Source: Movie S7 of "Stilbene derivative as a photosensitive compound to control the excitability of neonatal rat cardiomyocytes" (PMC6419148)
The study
The authors grow confluent layers of neonatal rat ventricular cardiomyocytes and test how c-TAB, a light-sensitive stilbene compound with trans and cis forms, affects electrical excitation. They film the layers before, during and after exposure to the compound, with or without near-UV light (365 nm).

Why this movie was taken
It belongs to the series (S5 to S11) testing the cis form, made by UV-irradiating c-TAB before adding it to the cells at 50 µM. The file has no descriptive caption; from the file order it is most likely the layer after the cis-c-TAB was washed out, with no UV applied to the cells themselves, but this is not certain. Cells are loaded with the calcium dye Fluo-4 (greyscale, brighter when calcium rises) and viewed at low magnification with an intensified camera. Single panel; no clock or scale bar. The methods give acquisition at 50 frames per second; about half of the file's 1000 frames are repeats.

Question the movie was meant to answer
Is there calcium activity in the layer at this stage, and if so, where does it appear and how does it change over space and time?

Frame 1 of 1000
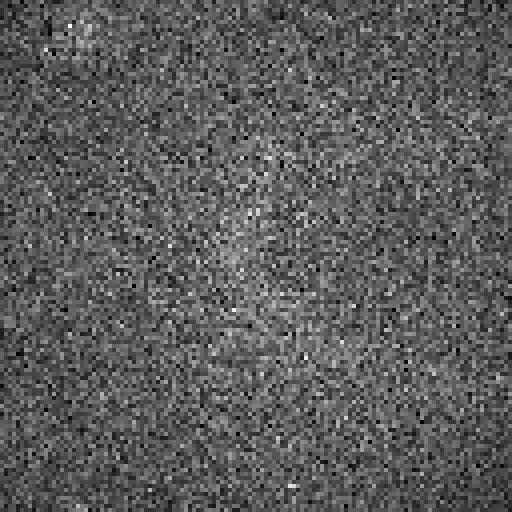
The tissue is a confluent sheet of neonatal rat ventricular cardiomyocytes, a flat stand-in for ventricular muscle. Normally, sodium channels fire the action potential, L-type channels admit calcium, and ryanodine receptors release much more from the sarcoplasmic reticulum; SERCA and the sodium-calcium exchanger then clear it. Gap junctions pass current to neighbouring cells, so excitation crosses the layer as a wave, and Fluo-4 reports the calcium transient that follows it.

The experiment asks whether the layer can still do this after exposure to cis-c-TAB, probably following washout. Returning waves would mean that any block was reversible; silence or patchy activity would suggest residual compound, depressed excitability, weak coupling or damage.

At this moment the layer shows no recognisable calcium wave. Fluo-4 signal is low and nearly uniform, with no front separating excited from resting cells, so most of the sheet is probably at diastolic calcium. Slightly stronger signal through the centre and in a small patch near one corner could reflect denser cells, more dye, uneven illumination or modestly raised calcium. Camera noise hides individual cells and could mask weak transients. One frame cannot distinguish a quiescent layer from one resting between beats; that needs a change over time.

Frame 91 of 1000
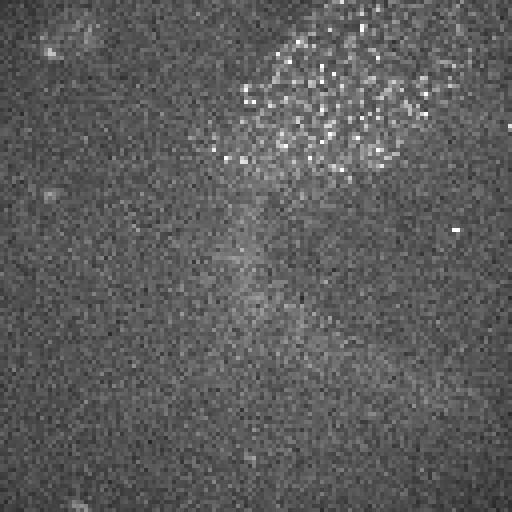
The layer can be excited: a calcium wave enters from beyond one edge of the viewed area at about 0.7 s and spreads inward. Fluo-4 signal first rises in a small cluster at that edge, then soon fills a much larger region with a curved leading boundary, while the cells ahead of it stay at baseline. This orderly, contiguous growth argues for propagation rather than scattered spontaneous release. Probably each depolarised cell passes current through gap junctions, bringing its neighbours to sodium-channel threshold, and calcium entry and sarcoplasmic reticulum release follow. The origin lies out of view, so it could be a pacemaking cluster or a stimulating electrode.

Before the wave, the layer has no front, but it is not fully silent: a few isolated spots far from the entry point rise and decay like calcium transients without exciting their neighbours, so they are probably single cells firing on their own. Another sits at the entry edge and fires about 0.15 s before the wave, a possible but unproven trigger.

The active region is speckled, probably because cells respond unequally. If this is washout, conduction has recovered at least locally. The faint central arc was there before the wave and stays in place, so it is probably dye, cell density or illumination rather than raised calcium.

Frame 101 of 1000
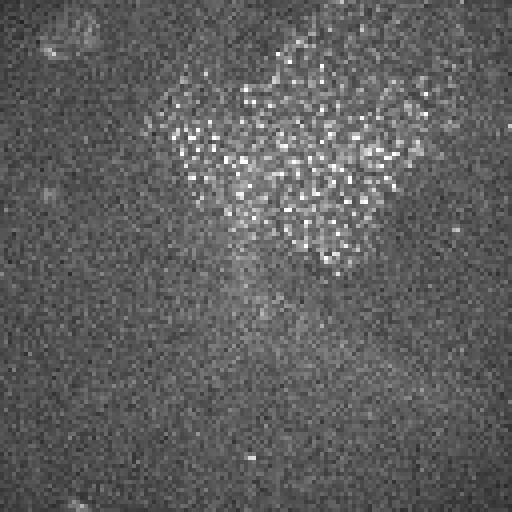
The layer is still conducting, but unevenly. The calcium front has pushed deeper as an irregular tongue, and a second lobe has spread sideways and begun to turn back toward the edge where the wave entered. Between that lobe and the original active region, cells stay near baseline, and the flank facing them has barely moved. This probably marks weak coupling, fewer excitable cells or residual inhibition, with current reaching threshold only around the obstacle. Such turning can lead to re-entry, but no circuit is visible yet. The tongue's tip advanced quickly and then gained almost nothing over the last 0.04 s or so.

Behind the front, Fluo-4 signal is starting to fall near the entry edge, as expected when SERCA and sodium-calcium exchange clear calcium. Many bright specks hold their positions across frames, so random intensifier noise is a weak explanation for the grain. Unequal cell responses fit better than fixed detector gain, because the specks are hardly brighter than their surroundings when the tissue is at rest.

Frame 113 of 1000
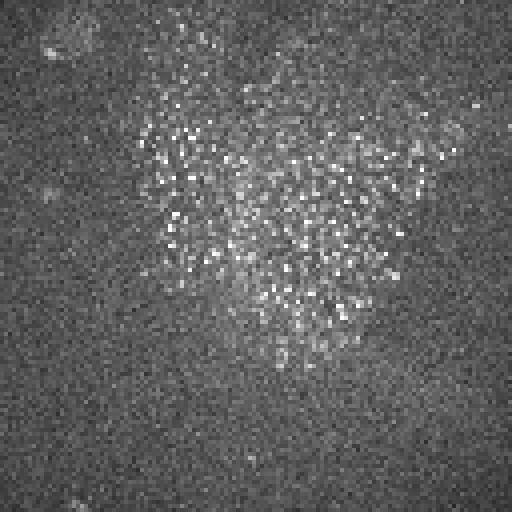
The layer keeps propagating excitation, but in steps. The tongue's tip, which had stalled, holds at first while cells in the notch between it and the sideways lobe switch on. The front then broadens and moves much deeper into the sheet. This fits a current source-sink mismatch: a narrow tip may supply too little gap-junction current to bring the resting cells ahead to threshold until more neighbours fire beside it. Patchy excitability could produce the same pause.

The turning lobe has meanwhile run back to the edge where the wave entered, still separated from the original path by a strip of quiet cells. Fluo-4 signal on that original path has fallen further, so calcium is being cleared there. If those cells have also regained excitability, the lobe could re-excite them, but no such second activation is visible. The lobe's outer flank has barely moved outward, suggesting poor conduction or block there, perhaps from residual cis-c-TAB or pre-existing unevenness.

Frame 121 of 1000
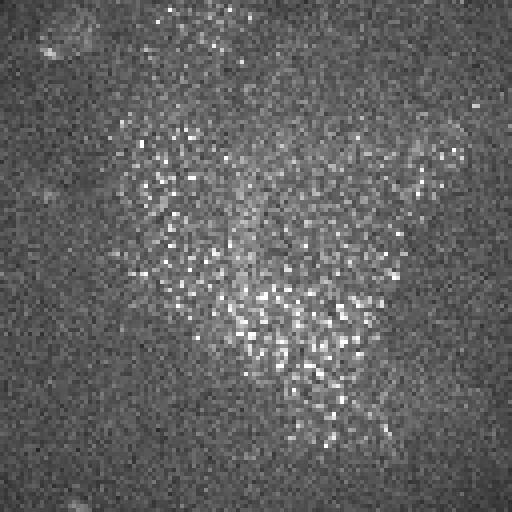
The layer is now carrying calcium as a travelling band with a recovering wake, and the front is still moving deeper into the sheet. Fluo-4 rises in cells well beyond the earlier tip while it falls through the centre behind them, so SERCA and sodium-calcium exchange are probably restoring diastolic calcium in sequence.

The lobe's outer flank has also crept outward, more slowly than the tip. My earlier suggestion of block there looks wrong: slow conduction, perhaps from weaker coupling or reduced excitability, fits better. The opposite flank of the tongue has hardly advanced, so block remains possible there.

Near the entry edge, the turning lobe is recruiting cells sideways into the quiet strip, toward the original path, as signal in its own earlier track fades. If this excitation reaches recovered tissue, it could close a re-entrant circuit. The original path has not visibly fired again, so re-entry remains only a possibility.

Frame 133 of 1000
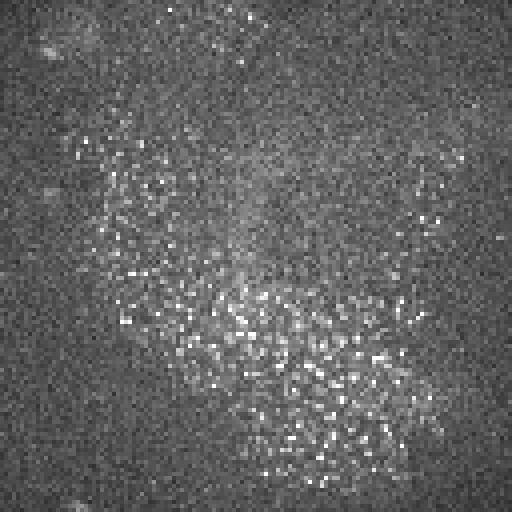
The layer is spreading excitation outward on nearly every side while its core recovers. Beyond the narrow passage, the tongue's tip is fanning out: Fluo-4 rises in cells on both sides of it as well as deeper into the sheet. This probably means enough cells are now firing together to supply the resting tissue around them with gap-junction current, supporting the earlier source-sink explanation.

The lobe's outer flank also advances, with new cells switching on as signal fades in those behind them. The opposite flank now recruits cells along its deeper part, so complete block there, which I had left open, looks unlikely; delayed or patchy conduction fits better.

Calcium keeps falling through the centre, consistent with sequential clearance. Near the entry edge, the turning lobe dims and gains only a few cells toward the original path, which has not fired again. Slow, weak recruitment there still leaves re-entry unproven.

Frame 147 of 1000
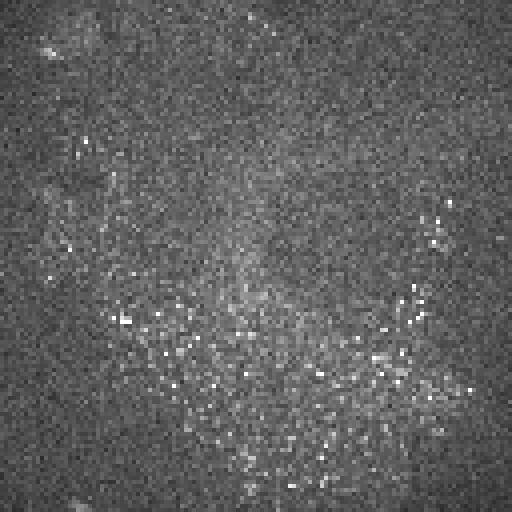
The layer is now mostly relaxing while a weakening front persists at its margins. Fluo-4 signal falls across the broad core and the deep tip, leaving scattered brighter cells, so calcium removal now outweighs new release there. The whole region dims within a short span, as expected if it fired nearly together once the wave had fanned out; tissue along the wave's path stays above half its peak for only about 0.3 s, an ordinary brief transient rather than slow overload.

Excitation has not stopped. Cells fill in along the resting border between one flank and the tip, a faint patch switches on farther out beyond that flank, and a few cells fire outside the opposite flank. The outer patch is partly separated from the fading tissue by dim cells, which may have conducted with small transients too weak to detect. The sparse recruitment could mean weaker coupling, reduced excitability or poorer dye loading.

Near the entry edge, the turning lobe has shrunk to a few cells without relighting the original path, making re-entry by that route less likely on this beat.

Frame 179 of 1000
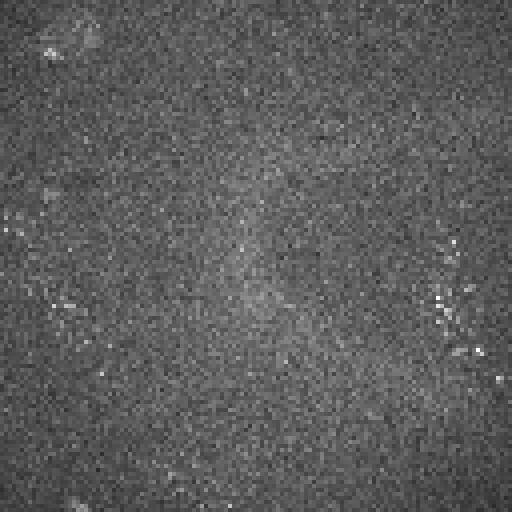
The layer has almost finished this beat: most of the sheet is back near diastolic calcium, and excitation survives only as thin, slow fronts at its margins. Fluo-4 signal fades through the core and deep tip, while new cells switch on farther out on both flanks and in a sparse group beside the former tip, near the far edge. On one flank, the outer patch and the border cells merge into a single arc moving outward, so they probably belong to one wave, with few strongly responding cells between them.

These bands are narrow probably because conduction is slow: with similar transient durations, a slower wave leaves a shorter stretch of tissue active at once. Sparse recruitment could also thin them.

The turning lobe has gone dark without re-exciting the original path, so no re-entry by that route is visible on this beat. The central arc outlasts the wave, supporting a fixed background rather than a calcium transient.

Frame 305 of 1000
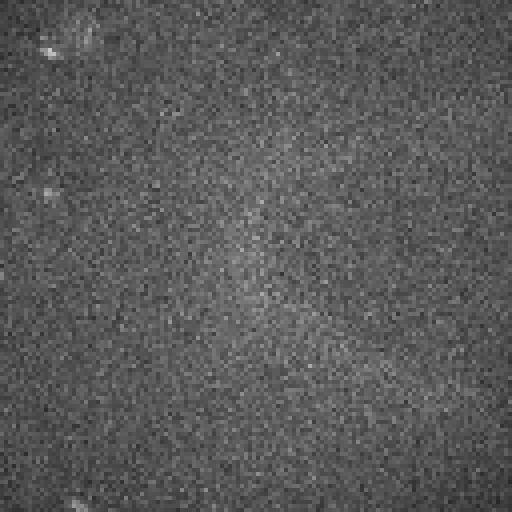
The layer finishes its beat and falls quiet: the last marginal fronts thin out and stop by about 2.4 s, and no new wave enters. On one flank, the arc drifts deeper along the margin, breaks into a few Fluo-4-bright cells, then disappears within view. Its sparse cells probably supplied too little current to excite the tissue ahead, so propagation failed. The opposite front slides toward the nearby edge as it dwindles, so it may have died or left the field.

As the fronts die, single spots fire without recruiting neighbours. One in the recovered tissue had fired with the wave and fires again alone about 0.9 s later; another near a former flank had already fired 1.8 s earlier, before the wave reached that side. Each jumps up quickly and declines over tenths of a second, far longer than the camera's frame-to-frame smearing, so these are probably calcium transients in single cells, spontaneous or delayed. Poor coupling or the large current sink of resting neighbours would keep them local.

No wave has returned through the recovered core, so sustained re-entry is unsupported on this beat. The central arc and static patches show no transient, as background would.

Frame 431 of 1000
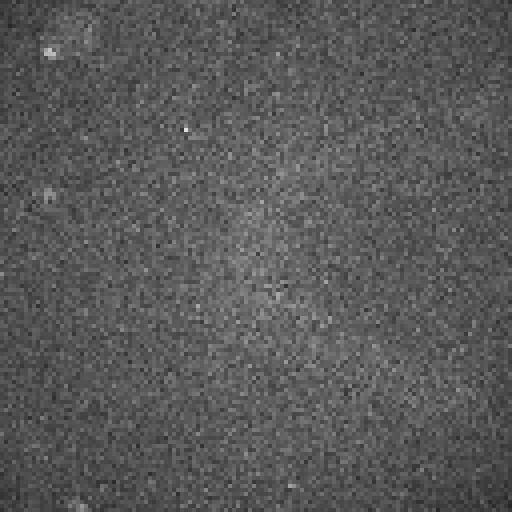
The layer stays quiet as a sheet: no calcium front enters or forms in the viewed area, and Fluo-4 signal over most cells remains at its diastolic level. The sheet conducted a beat earlier, so this silence reflects rest between beats rather than a general loss of excitability. Cells that fired should have had time to recover, so what is missing is probably a trigger: either the pacing source is slow, or its later beats are failing outside the field. A long gap would fit slow spontaneous pacemaking or some remaining depression by cis-c-TAB, but one beat gives no rate.

Single cells, however, keep firing. Several isolated points rise quickly and decay over 0.2 to 0.6 s, the shape of a calcium transient, and most have fired at the same places before. One, in recovered tissue and still bright now, had joined the wave and now fires alone. Another sits at the very edge where the wave entered, yet no wave follows it. Probably each such cell passes too little current through its gap junctions to bring its resting neighbours to threshold, so spontaneous firing stays local. The central arc shows no transient.

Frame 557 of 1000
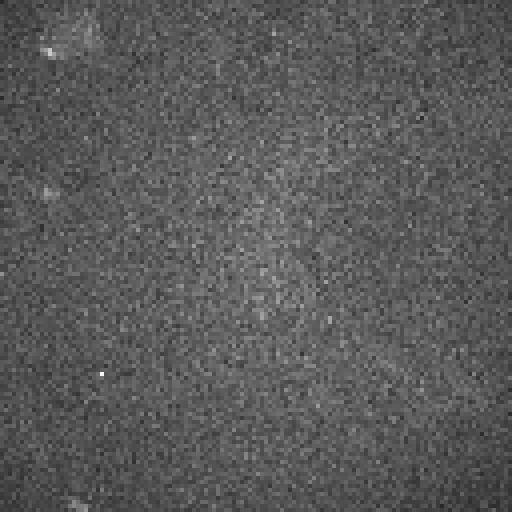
The layer remains at rest: no calcium wave enters or forms, and Fluo-4 signal across the sheet stays at its diastolic level. This silence has now lasted about three seconds, longer than the nearly two seconds the earlier beat took to cross and die out. Ventricular myocytes usually recover excitability well within that time, so refractoriness is an unlikely explanation. The sheet probably lacks a stimulus strong enough to reach it, because pacing is infrequent or later waves fail outside the field. Residual cis-c-TAB could contribute to either, but this interval cannot test that.

Single cells continue to fire on their own schedules, mostly at places that have fired before. One beside a former flank lights for the third time, again about 1.9 s after its last transient, and decays in place without exciting its neighbours. That regularity suggests spontaneous pacemaking in individual cells whose current is too small, or whose coupling is too weak, to excite the resting layer. The central arc shifts very slightly sideways, too gradually for a beat's calcium transient.

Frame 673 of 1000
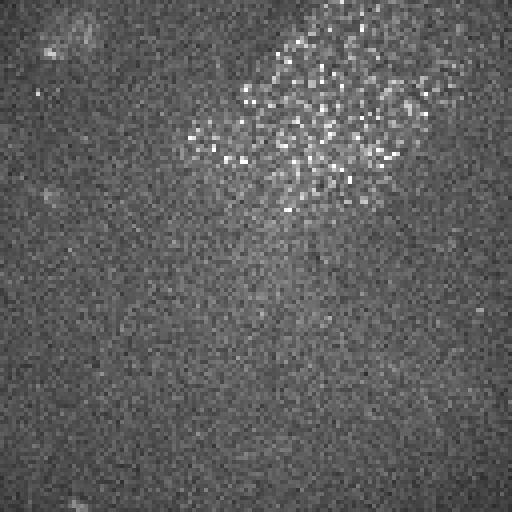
The layer fires again: after a long rest, a second calcium wave enters from beyond the field and spreads inward. Fluo-4 first rises weakly in a few cells along one edge, then across a broad, contiguous area reaching toward the centre, with a lobe pushing out to one side, while the cells ahead stay at baseline. The rested sheet was therefore excitable and was waiting for a trigger, as suspected. An out-of-view pacemaker or stimulus could supply it.

Counting from the first wave at a similar extent, the interval is 5.8 seconds. That is slow, and residual cis-c-TAB could contribute, but without a control rate from this field it cannot be blamed.

The irregular front suggests that conduction remains uneven. Signal is already sparse near the entry site, perhaps from early calcium clearance or weaker responses. Most of the single cells that fired during the rest lie away from where the wave began. One at the entry edge fires about half a second before the wave, but it also fired earlier with no wave following, so it is not a reliable trigger; it may simply lie near a pacemaking region outside the field.

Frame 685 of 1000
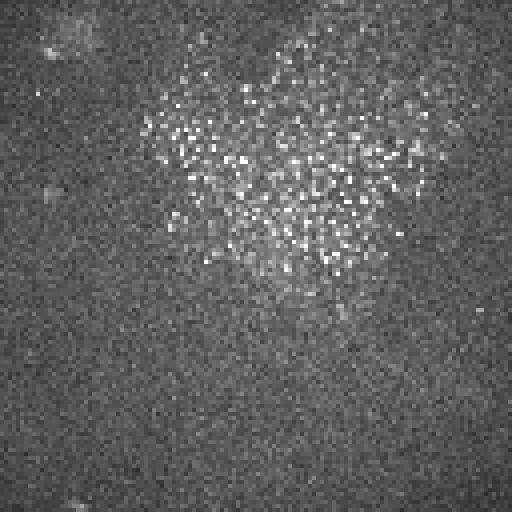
The layer is conducting its second beat along much the same course as the first. The front drives a tongue toward the centre, where the tip advances quickly and then nearly stalls while cells between it and the sideways lobe switch on. Only then do faint Fluo-4 signals appear ahead of the tip. This repeated sequence supports the source-sink explanation: the tip probably needs added current from firing neighbours to excite the tissue beyond.

The lobe again turns back toward the entry edge, around a strip of quiet cells, and the opposite flank gains only a few cells. After such a long rest, leftover refractoriness is unlikely to shape this path. Fixed differences in coupling, cell density or excitability fit better, although unevenly retained cis-c-TAB could also persist between beats.

Near the entry edge, signal fades as calcium is cleared. The lobe has not re-excited that tissue, so the turn is not yet re-entry.

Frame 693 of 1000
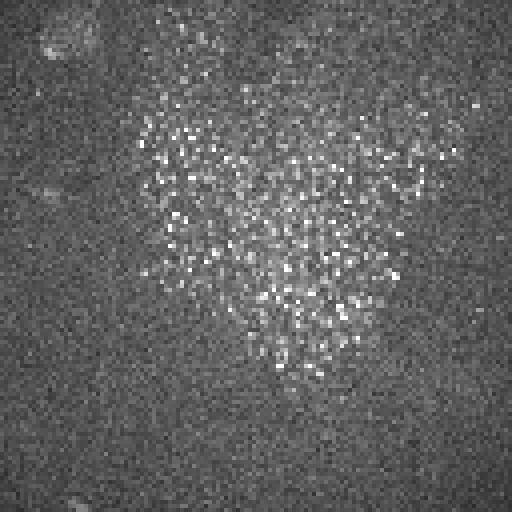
The layer breaks through the narrow stretch where its front had slowed, and the second wave now runs deep into the sheet. The cells that were only faintly active ahead of the tip become strongly Fluo-4-bright, and new cells switch on steadily beyond them with no second pause. This weakens any idea that the tissue ahead is itself inexcitable. More likely, the cells firing beside the tip now supply enough gap-junction current to bring it to threshold, as on the first beat.

Cells between the tongue and the sideways lobe also fire, filling more of the notch. The lobe's outer flank creeps outward by comparison, while the opposite flank gains only scattered cells, so conduction stays direction-dependent.

Calcium falls along the entry path and begins to fall in the upper core, consistent with SERCA and sodium-calcium exchange clearing it in firing order. The lobe has again turned back to the entry edge, but the fading path beside it does not relight, so re-entry is still not seen.

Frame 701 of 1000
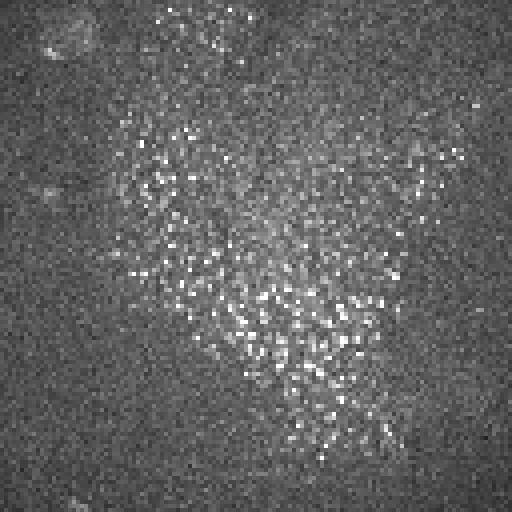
The layer pushes its second wave nearly across the field while the core behind it relaxes. The deep tip first leaps ahead as sparse, faintly Fluo-4-bright cells; these then strengthen and neighbours join them, but the leading edge gains little more. Cells there probably reach threshold almost together, and much of the brightening that follows is their calcium rise catching up with a faster electrical front, although camera averaging over about 0.04 s adds some of the lag. The later slowing probably means poorer conduction near the far side; the first beat also slowed there.

The border between the tip and the sideways lobe fills in as a slanting front, and the lobe's outer flank advances over a much shorter distance, so slow lateral conduction recurs. The opposite flank thins to a few cells.

Signal falls through the upper core, leaving the wave as a band around recovering tissue. At the entry edge, the turned lobe fires cells sideways toward the original path while its own track fades, as on the first beat. That path still has not relit, so re-entry remains undemonstrated.

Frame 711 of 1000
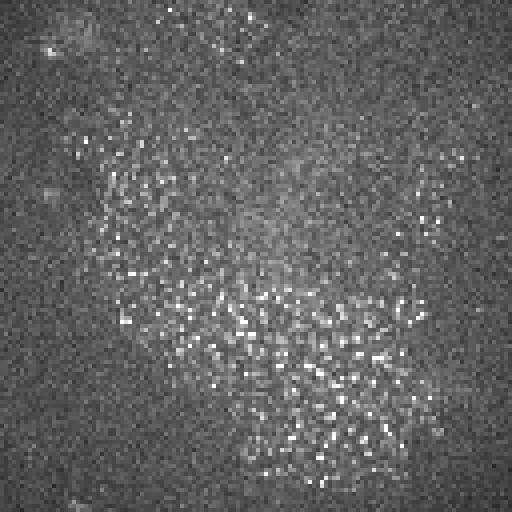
The layer now spreads its second wave sideways from the deep tip while the core returns toward diastolic calcium. Faint Fluo-4 signal first appears beside and just ahead of the tip, then strengthens as cells switch on along both sides, turning a narrow tongue into a broad band; the deepest edge gains less ground. As on the first beat, a wide group of firing cells probably supplies enough gap-junction current to excite the tissue flanking it.

The sideways lobe's outer flank also creeps outward, with a small group firing beyond it, and its border with the tip fills further. The opposite flank, which had thinned to a few cells, gains new ones along its deeper part, again favouring delayed or patchy conduction over complete block.

Behind these fronts, signal falls through the core, where calcium is being cleared. At the entry edge, the turned lobe dims and gains only a few cells sideways, too sparse to show that the wave has re-entered the original path.

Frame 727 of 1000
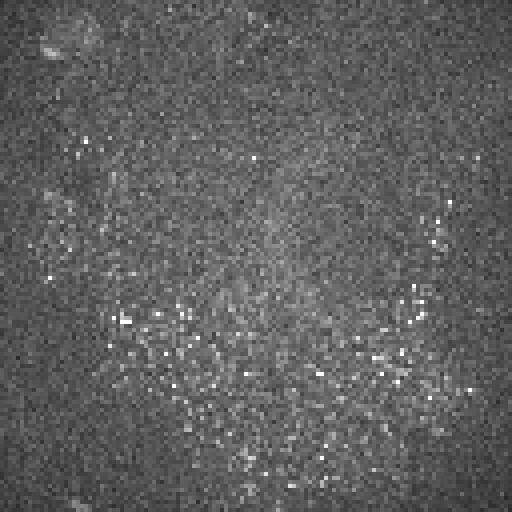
The layer moves from spreading its second wave to clearing it: calcium falls through the broad core and then the deep tip, while excitation persists at the margins. Fluo-4 dims first where the wave passed earlier, then across the deep region within a short span, as SERCA and sodium-calcium exchange overtake release. A few points stay bright in place as their surroundings fade, probably cells with larger or longer transients: the same points stood out on the first beat but are hardly brighter than their neighbours at rest, so extra dye alone does not explain them.

Cells keep firing along the border between the sideways lobe and the tip. Farther out, a faint patch gradually switches on beyond the lobe's dimming outer flank, across a gap of weakly responding cells, as on the first beat. That repetition favours a lasting local difference in coupling, excitability or dye loading over chance. The opposite flank also gains sparse cells outward.

The turned lobe has almost gone dark at the entry edge without relighting the original path, so re-entry there looks unlikely again.

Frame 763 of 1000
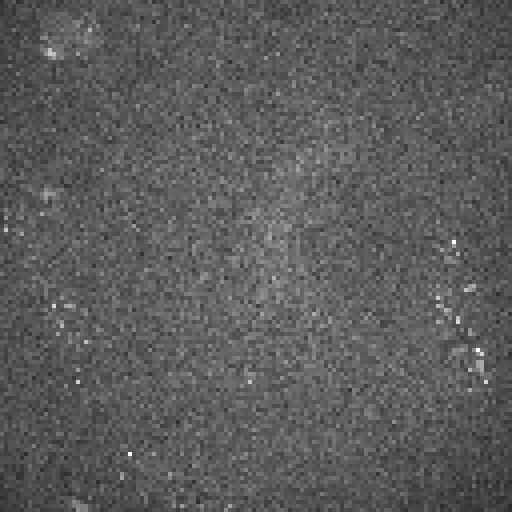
The layer has nearly finished its second beat: calcium is back near its diastolic level across the core and most of the deep tip, and only thin, slow fronts survive at the margins. Fluo-4 fades from the interior outward, while the sideways lobe's border cells and outer patch join into one narrow arc, as on the first beat. That arc moves outward, then breaks into a few cells, and some of its activity reaches the nearby edge. On the opposite flank, a sparse chain advances outward with new cells still switching on beyond it. A third small group creeps sideways along the far edge as it thins.

The arc's thinning suggests that too few cells fire together to supply the resting tissue with enough gap-junction current, though weak Fluo-4 responses could hide part of the front. This pattern arrives at about the same delay after entry as before, which favours stable local properties over beat-to-beat chance. The turned lobe is dark and nothing relights the core, so no re-entry is visible.

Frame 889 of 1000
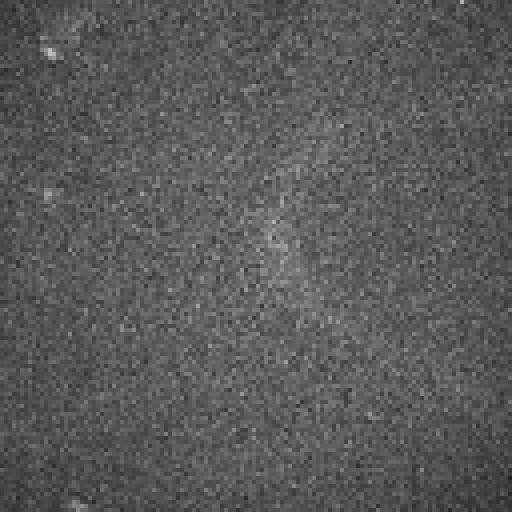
The layer ends its second beat and returns to rest: the surviving marginal fronts fade, and no new calcium wave enters. On the flank opposite the sideways lobe, the sparse chain moves outward to the nearby edge while dwindling to a few Fluo-4-bright cells, so it may have died there or left the field. On the lobe's side, the arc thins to a handful of cells. The small group near the far edge shifts toward it, and both disappear as they converge. Too little depolarising current could explain this, but so could collision, with each front meeting tissue the other had just left refractory.

Afterwards, one cell lights up near the chain's former path and dims in place without recruiting neighbours. It is the same cell that fired in earlier intervals, and this transient again follows its last by about 1.8 s, unaltered by the two passing waves. That supports a spontaneously beating cell poorly coupled to the sheet over a camera event. The cell at the entry edge also fires again, and again no wave follows.

The core never refires, so this beat also ends without visible re-entry. Continued silence is expected: at the earlier interval, a third wave would fall after the movie ends.

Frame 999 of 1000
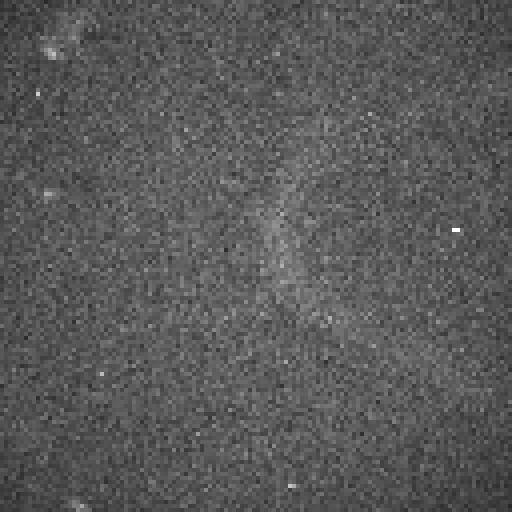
The layer stays at rest to the end of the movie: no calcium front enters or forms, and Fluo-4 signal remains diastolic through the core and margins. This silence was expected at the earlier interval, so it does not show that excitability has been lost again.

Single cells still fire without recruiting neighbours. One, near the margin of the sheet's active region, stays bright for roughly 0.6 s before dimming, its third such long transient at intervals of about 3.7 s. The cell near the former flank fires for a sixth time, keeping its rhythm of about 1.8 s. These private rhythms suggest spontaneously active myocytes that are too weakly coupled, or too few, to drive the layer.

The central arc has drifted slightly across the field, and the broad part of one corner patch fades, neither in step with a beat, so they are probably out-of-focus or moving material.

Overall, the sheet shows calcium activity as two propagated beats 5.8 seconds apart, entering from the same edge and following nearly the same uneven course, with no visible re-entry. If this is washout, conduction has returned. The slow rate and patchy margins could reflect residual cis-c-TAB or the culture itself; a pre-exposure recording of this layer would help separate them.

